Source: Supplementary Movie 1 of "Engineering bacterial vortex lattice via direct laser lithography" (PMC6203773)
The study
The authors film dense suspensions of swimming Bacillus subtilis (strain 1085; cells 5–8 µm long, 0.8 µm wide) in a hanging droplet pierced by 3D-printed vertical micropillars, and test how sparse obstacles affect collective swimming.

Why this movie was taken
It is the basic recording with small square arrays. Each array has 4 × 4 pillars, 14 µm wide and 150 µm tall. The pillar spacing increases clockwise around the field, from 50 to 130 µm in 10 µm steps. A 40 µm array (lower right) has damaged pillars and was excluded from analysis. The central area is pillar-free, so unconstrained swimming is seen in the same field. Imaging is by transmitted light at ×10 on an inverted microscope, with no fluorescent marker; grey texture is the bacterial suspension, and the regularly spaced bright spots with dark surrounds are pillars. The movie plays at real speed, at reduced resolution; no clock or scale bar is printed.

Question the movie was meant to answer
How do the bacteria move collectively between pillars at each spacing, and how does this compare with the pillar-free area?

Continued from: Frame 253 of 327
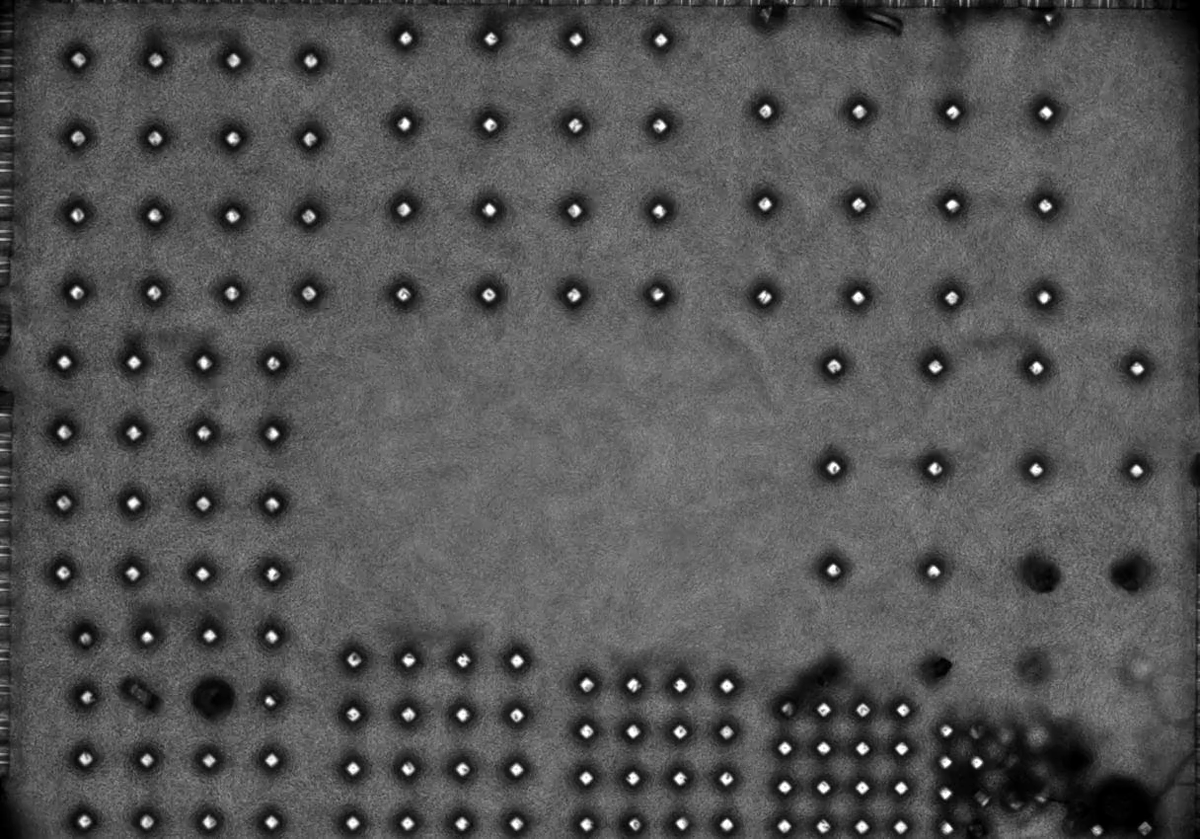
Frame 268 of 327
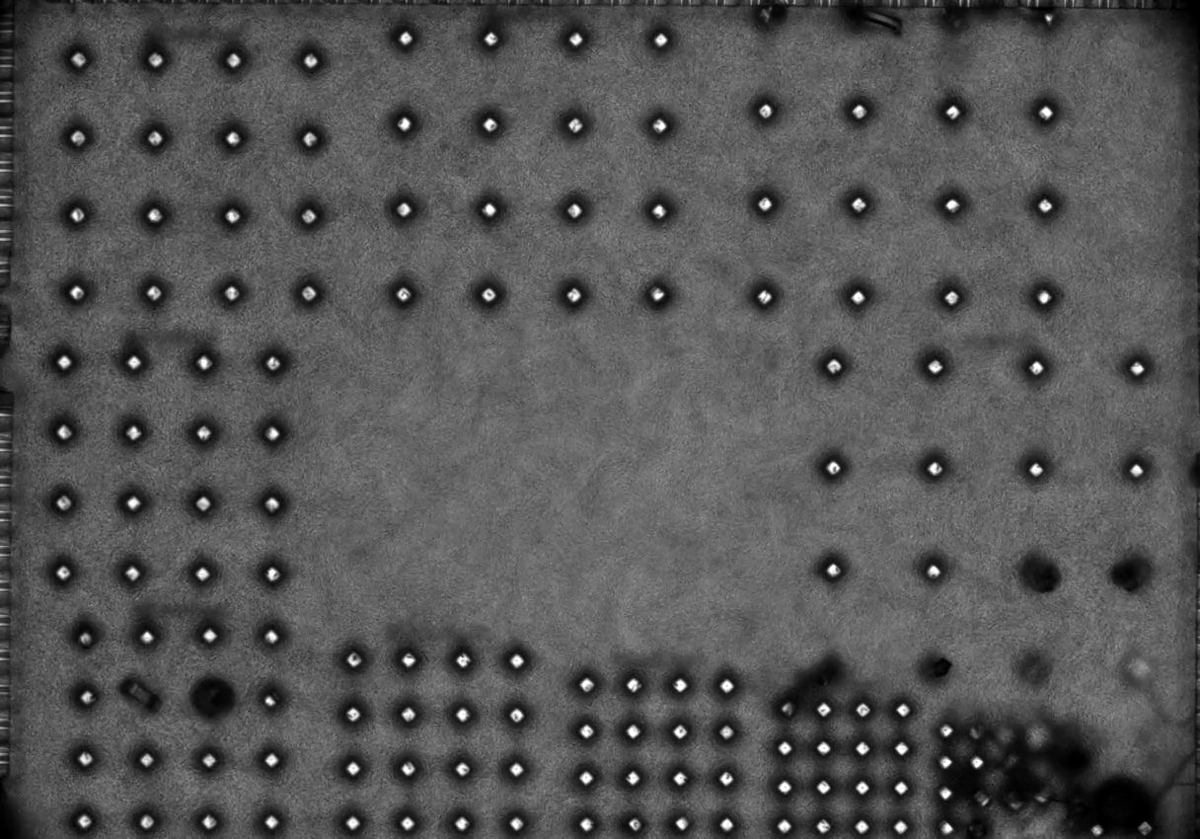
The bacteria in the pillar-free centre finish dispersing the bowed arc at the upper right and build short, differently angled bands elsewhere. The arc does not simply fade: over the first two thirds of the interval its cells draw together into two compact dark groups, one with a thin tail, and only by the end do these blur. Gathering or tilting at the bend probably replaced the shared alignment before the flow mixed the cells away. Paler and darker patches alternate across the left and middle, and short bent bands sharpen between them before softening into mottling.

At this scale viscosity stops fluid almost as soon as the driving ceases, so a stream cannot coast. It lasts only while its rods stay aligned enough to push together, which would explain why aligned bands disappear within fractions of a second.

Between the pillars, the two corner swirls at 80 µm have resumed their original sense, so all nine gaps alternate again, as they do at 70 and 90 µm. That recovery suggests the neighbours help restore a swirl's direction.

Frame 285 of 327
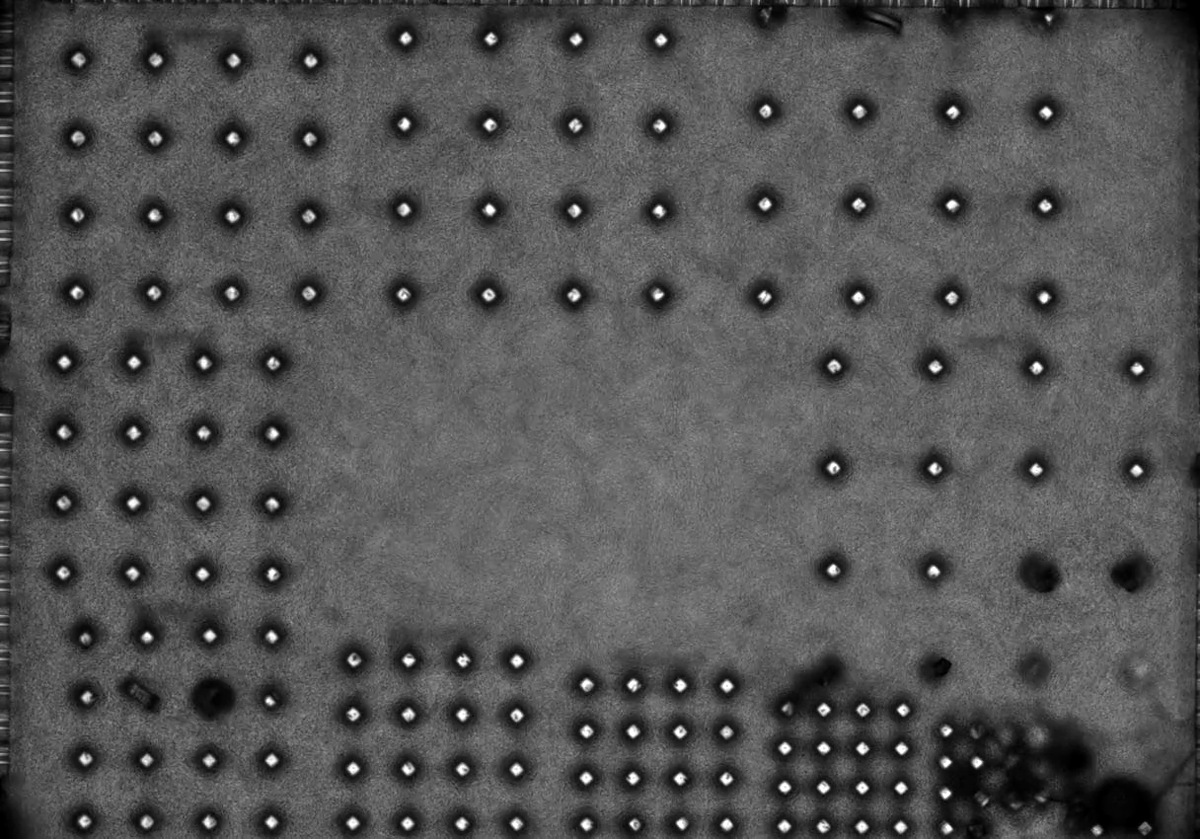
The bacteria in the pillar-free centre keep renewing their streams without settling into a lasting pattern. A pale curved streak low in the centre, lying in a stream toward the left-hand arrays, is lost within the first few frames. A small dark group near the lower left remains recognisable until about mid-interval and then disperses. Soft mottling and a thin oblique streak right of the middle follow, and by the end the texture is smoother, with only faint streaks toward the upper right. The smoother texture does not mean slower swimming: cells move slightly faster on average than in the previous interval.

Dark wisps also appear early in the lane between the two upper arrays and persist. Cells there increasingly stream out of the lane into the open area, from well under 1 to about 2 µm per frame, so the wisps probably mark a stream's edge. They do not repeat from gap to gap and are not pinned vortices.

Pinned vortices do persist, alternating in every gap at 70 and 80 µm, while five gaps at 120 µm and four at 130 µm reverse.

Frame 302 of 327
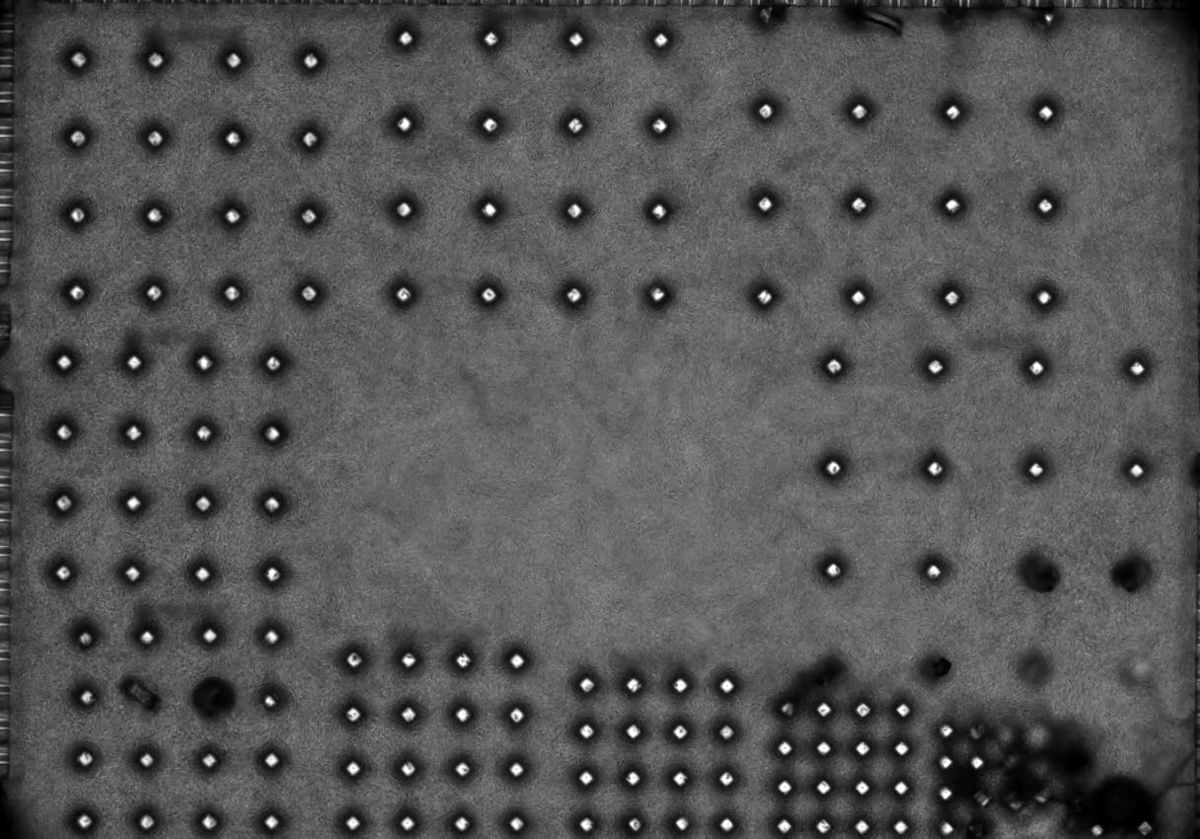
The bacteria in the pillar-free centre shift from a smooth texture back to distinct groups, one of which the flow draws out. Above and left of the middle, a darker group emerges before mid-interval, stays close to where it formed, and by the end is an oblique streak more than half a neighbouring pillar gap long. The local flow strains more strongly than average as it lengthens, along nearly the same axis, and then turns the streak counterclockwise. As with the earlier band at the upper right, strain probably stretches the group and orients its rods, though cells tilting or joining at its ends could add to it. Similar deformation at a second, distant site suggests that the swimmers' own flows produce it wherever streams meet. Short bent bands and mottling also return right of this group.

The wisps in the lane between the two upper arrays largely fade although cells still stream out there, so streaks are not needed for a stream.

Within the arrays, alternation holds in all gaps at 70 and 80 µm, though one corner swirl at 70 µm weakens for several frames before recovering.

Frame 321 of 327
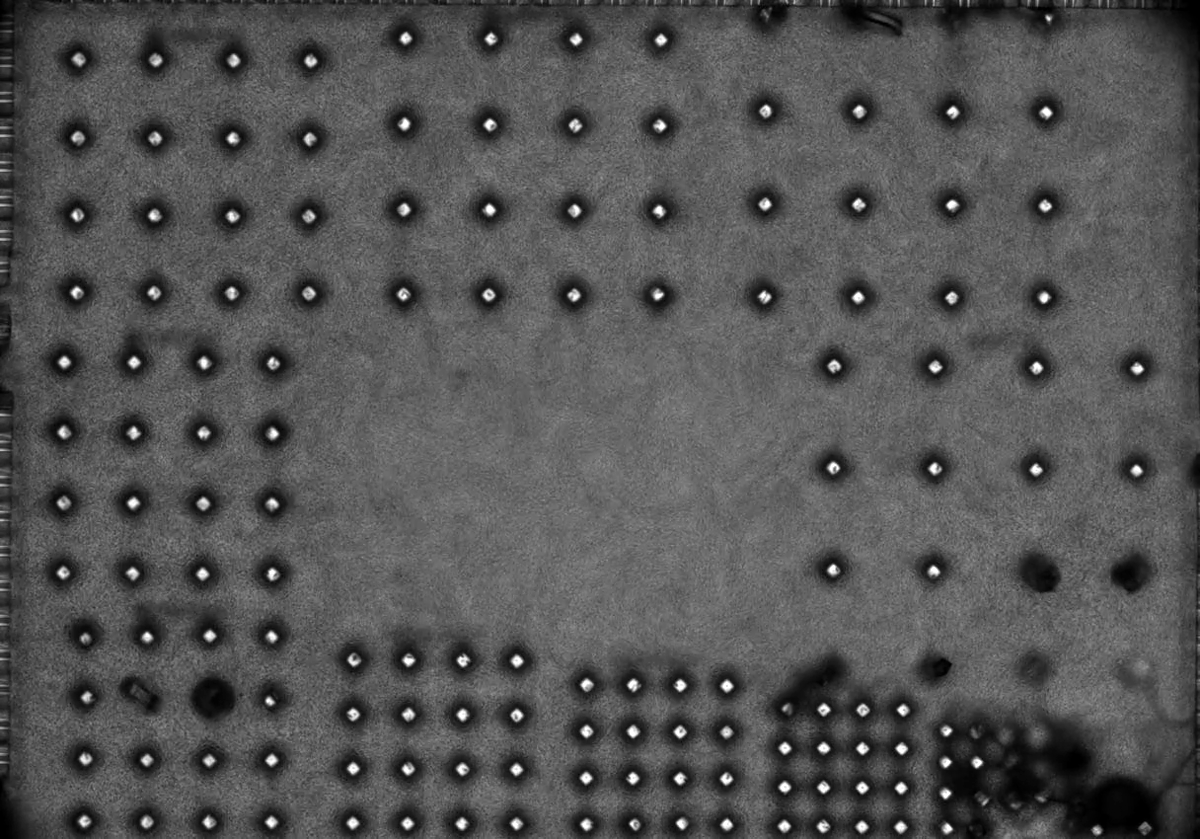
The bacteria in the pillar-free centre break up the oblique streak, but the group at its upper end survives by sitting in a swirl's core. The lower part blurs into mottling within the first third or so of the interval. The small dark patch that remains stays nearly in place and turns counterclockwise by about eighty degrees, while cells a few lengths away circle it at nearly 2 µm per frame. The fluid at this spot rotates almost three times as strongly as is average for the open area, about fast enough to turn the patch. Cells are probably trapped or tilted there, spinning together with little stretching.

From mid-interval, faint streaks also extend from just below the upper pillar row into the open area, roughly perpendicular to it. Cells there move partly along the row rather than along the streaks, so these streaks do not reveal the direction of flow.

Within the arrays, all nine swirls still alternate at 80 µm and nearly all at 90 µm. At 70 µm one corner swirl stalls and begins to reverse near the end, the other eight holding.

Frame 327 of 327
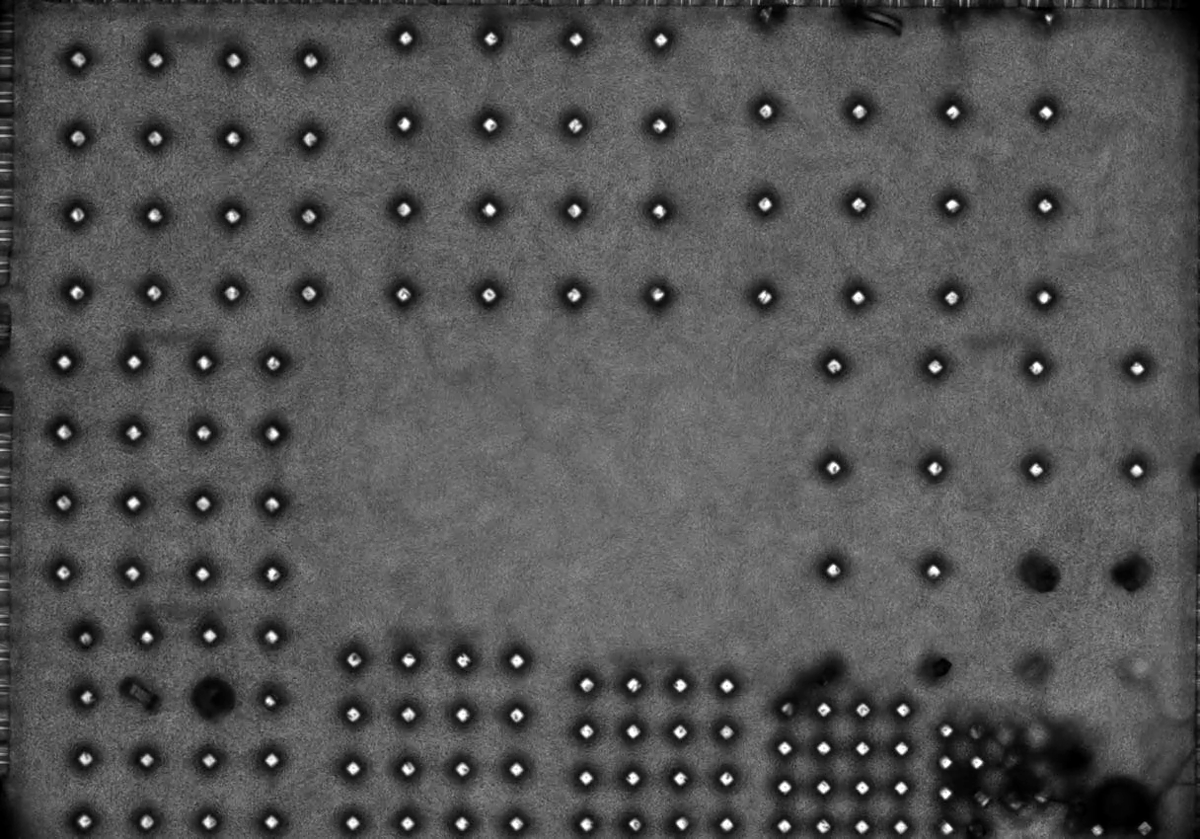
The bacteria in the pillar-free centre are still reorganising as the movie ends. The small dark group below the upper pillar row stays in the core of its counterclockwise swirl but broadens and loses contrast, as expected if its gathered or tilted cells are being dispersed. The faint streaks below that row change shape without fixing to particular pillars. Six frames are too few for the flow itself to change much.

Over the whole movie, aligned groups in the open suspension repeatedly form, bend or stretch and disperse at changing sites, and the flow there loses most of its pattern within about twenty frames, which fits sustained bacterial turbulence. The arrays divide by spacing. At 70 and 80 µm each gap has held one swirl, opposite to its neighbours, virtually throughout, although one corner gap at 70 µm now turns weakly the wrong way. At 90 µm the pattern is complete again after coming and going, at 60 µm weaker swirls mostly follow it, and at 100–130 µm swirls still wander and reverse. Pillars thus pin the bacteria's own vortices only when their spacing suits them.

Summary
Each *Bacillus subtilis* rod swims with bundled flagella powered by proton-motive force, pushing fluid out fore and aft. Crowded rods align by collision and carry one another in shared flows, but the same flows bend the alignment, so streams keep breaking up and re-forming. The pillars can only deflect cells and add drag.

No clock is printed, so times are frames; at an ordinary video rate the movie would last about 11–13 s. In the pillar-free centre, cells move on average about 1.6 µm per frame, roughly 40–50 µm/s at that rate, close to the 50 µm/s reported for unconfined suspensions of this strain [PMC11929451]. Jets and swirls form, bend and vanish, and the flow loses most of its pattern within about 20 frames. Compact dark groups are carried by a stream (138–156), parked between streams (156–174), stretched and turned (220–264) or spun in a swirl's core (302–327). Within the arrays the fine texture hides a different state: pillars at the right spacing hold one swirl per gap. No trend toward rest is visible.

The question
Spacing decides whether the bacteria's motion is ordered. At 70 and 80 µm each gap holds one swirl turning opposite to its neighbours, and the full nine-gap pattern is present in 98% of frames. The lapses are brief: two corner gaps at 80 µm near frame 250, and one corner gap at 70 µm from about frame 319. At 90 µm the pattern comes and goes, neighbours turning oppositely in 66% of cases in the first half and 90% in the second. At 60 µm weaker swirls alternate in 76%. At 100–130 µm this falls to 64–54%, near the 50% expected by chance, and swirls reverse every 35–60 frames. At 50 µm the motion is weak, hard to measure and nearly unordered. The pillar-free centre, divided into the same grid, gives 48–55% and almost never the full pattern. Pillars therefore order and pin vortices best at 70–80 µm.

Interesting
1. The best spacing is close to the suspension's own scale. In the open centre opposite swirls tend to lie about 90 µm apart, somewhat more than the spacing that orders best. Pillars may select vortices that fit, and adjoining swirls then turn like meshed gears. Confidence is high for the order, moderate for the cause. Test: lengthen the cells or change their density to alter the natural vortex size, and see whether the best spacing shifts with it.

2. Faltering swirls at 80 µm recover their original sense within a few frames (246–250), while the 90 µm array drifts in and out of full order. Neighbours may restore a swirl's direction, weakly so when gaps are slightly too wide. Confidence is moderate for the events, low for the mechanism. Test: record for minutes and compare reversal rates of corner, edge and central gaps, and of a single gap without neighbours.

3. Texture is a poor guide to flow. Dark groups can ride a stream, sit between streams or spin in a swirl, and streak direction follows the flow only weakly. In the open centre the darkest places are slightly slower than average and the palest faster and more rotational. Contrast may therefore report cell tilt and depth as much as density. Confidence is high for the weak link, low for its cause. Test: combine fast confocal imaging of sparsely labelled cells with flow mapping.

